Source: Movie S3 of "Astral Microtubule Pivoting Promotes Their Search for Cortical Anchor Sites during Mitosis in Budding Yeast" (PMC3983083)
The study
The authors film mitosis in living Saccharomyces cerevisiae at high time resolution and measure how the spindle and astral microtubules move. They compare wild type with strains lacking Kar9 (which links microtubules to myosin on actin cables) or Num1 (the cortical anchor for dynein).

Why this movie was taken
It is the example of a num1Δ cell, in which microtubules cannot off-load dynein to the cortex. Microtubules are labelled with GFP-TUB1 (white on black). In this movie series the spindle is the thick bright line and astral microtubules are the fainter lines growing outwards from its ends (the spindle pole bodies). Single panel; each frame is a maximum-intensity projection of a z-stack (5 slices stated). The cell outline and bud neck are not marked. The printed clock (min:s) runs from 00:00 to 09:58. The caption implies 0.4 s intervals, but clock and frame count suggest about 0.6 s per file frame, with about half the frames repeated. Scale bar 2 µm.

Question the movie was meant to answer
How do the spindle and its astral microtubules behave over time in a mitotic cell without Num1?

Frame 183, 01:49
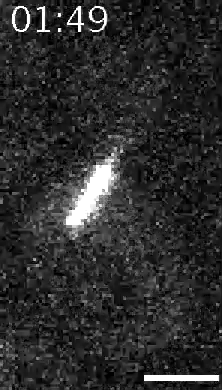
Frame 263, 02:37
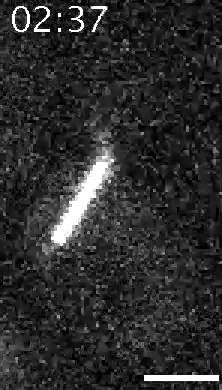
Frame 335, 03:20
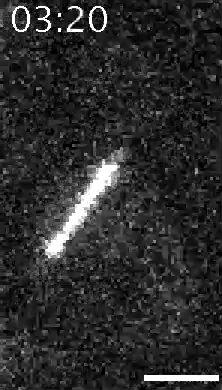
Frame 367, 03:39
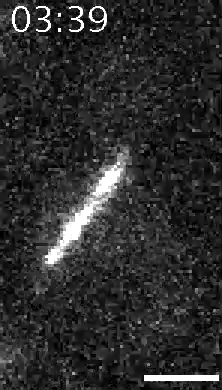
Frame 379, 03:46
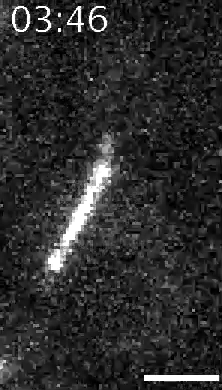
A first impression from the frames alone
One-sided elongation: the bud-facing pole is held at a fixed distance behind the neck while the other pole does nearly all the moving. Frames: from about 01:49 to the end the spindle roughly doubles in length. The upper pole stays within about 0.3 µm of one place, while the lower pole retreats about 1.5 µm into the mother. Knowledge: sliding by midzone motors pushes both poles equally, so a free spindle should lengthen about a fixed midpoint. Inference: something resists forward movement of the upper pole, or pulls the lower pole. Candidates are the astral microtubule pushing on the neck or bud cortex, the closed nucleus wedged at the neck, or an off-axis spindle pointing at the neck wall. The background predicts no pull without Num1, but does not predict a pole that is held in place.

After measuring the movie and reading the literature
One num1Δ spindle lengthens into the mother only
In the one filmed yeast cell lacking the dynein anchor Num1, the bud-facing end of the spindle stayed about half a micrometre behind the neck while the other end did almost all the lengthening, but a wild-type cell showed a shorter one-sided phase too, and what holds the front end is untested.

The tests that matter most for the cause could not be run: there is one num1Δ cell, with no neck, nuclear or pole marker and no depth. One test that could be run came out against a Num1-specific reading: a wild-type cell also lengthens one-sidedly for a while.

Budding yeast must push one end of its spindle through the neck. Dynein anchored by Num1 normally helps. In this num1Δ cell the first reader saw only the mother-side end move. Within the stated interval that is right. Time averages show the cell outline and neck. After drift correction, the mother pole moves 1.68 µm and the bud pole 0.04 µm between about 115 and 310 s; over the whole interval, 2.20 and 0.20 µm. A second method gives 1.64 and 0.09 µm for the fast phase. It gives larger bud-pole motion when uncorrected (0.32 µm) or over the whole film (0.55 µm). The bud pole had also swung 0.8 µm sideways before settling. It then stays 0.31-0.57 µm behind the neck row, depending on how the neck is drawn.

The spindle's own sliding may be symmetric: late in the film the midzone is near the middle (0.57), and the midpoint shifts about 1 µm into the mother. The simplest reading is a spindle that cannot pass the neck, and is not pulled, so its rear does the moving.

With the same drift-corrected measure, wild-type S1 first lengthens backwards (-1.07 against +0.02 µm) and then advances; over both wild-type films the bud pole advances 0.59 and 1.03 µm. So 1 of 2 wild-type cells shows a one-sided phase, and only sustained non-entry separates the num1Δ cell. The kar9Δ films do not elongate enough to compare.

What holds the front pole is open. Nucleus or neck resistance is my first choice. A push by the upper astral microtubule is close behind: the pole sits further back when that microtubule is longer (rho -0.65), though the fit could create this link. Such microtubules do buckle at the bud tip when dynein cannot work. Kar9 may help keep the pole near the neck; Figs 2 and 3 show pivoting near wild type at the daughter pole in num1Δ.

The paper says this spindle does not enter the bud and plots bud-pole position for wild type and kar9Δ only. Anaphase inside the mother without dynein is known. What is left is a measurement in one cell.

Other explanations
1. Upper astral microtubule pushes back on the neck or bud cortex. For: all 69 of 69 blocks fit an upper astral microtubule; detrended pole position correlates with its length, rho -0.65, and weakly with its angle, rho -0.35; buckling of bud-tip microtubules without dynein motor activity is known (PMC6080947). Against: the model fixes pole and microtubule base at the same point, so a length-position trade-off can produce this correlation; fitted lengths are short (median 0.8 µm). About 30%. My first draft said the pole does not recoil with this microtubule; that was unmeasured and is withdrawn.
2. Kar9/Myo2 keeps the front pole near the neck. For: Kar9 is intact and daughter-side pivoting is near wild type in num1Δ (Fig. 2, 3). It could stop backward drift, but not block entry. About 15% as main cause.
3. Residual pull on the mother pole. Against: dynein anchor absent. Not measured. About 7%.
4. Ordinary variation between cells or phases, nothing to do with Num1. For: wild-type S1 one-sided phase. Against: here it lasts minutes and the pole never enters. About 20%, overlapping with the others.
5. Drift, tilt or wrong pole call. Drift is measured and too small. Tilt cannot be measured. Two pole-finding methods agree in the fast phase. About 4%.

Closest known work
Nearest: PMC4887205 (passages opened): kar9Δ, dyn1Δ and Dyn1-AID kar9Δ cells can mis-position the anaphase spindle in the mother, delay, and may then thread the nucleus through the neck (citing Yeh et al. 1995). Same event; single-pole displacement is not given in those passages. 
PMC6080947 (passages opened): failed translocation into the neck without dynein, with buckling astral microtubules at the bud tip in dyn1-K2424A scs2/22Δ. Same failure, other mutants; no pole asymmetry in those passages.
PMC5192431 (passages opened): fast-then-slow sliding in S. cerevisiae; explains kinetics only.
PMC3983083 (source, opened): non-entry stated.
Left as new: only the two-pole measurement in one num1Δ cell. Yeh et al. 1995 was not read, so even that may be in print.

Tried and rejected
Drift as the cause. One-sided sliding inside the spindle (late midzone near the middle; not testable early because of clipping). Absence in wild type: came out against the claim, since S1 has a one-sided phase. Load sharing after the mother pole meets the cortex: not reproduced by the half-maximum track. Upper microtubule independence: not supported, a correlation exists. Half-maximum values after about 450 s discarded because fits fail. kar9Δ movies rejected as controls because they do not elongate comparably. The dim frame 425 was not flagged by the 0.75-of-median test; six-frame medians dilute it.

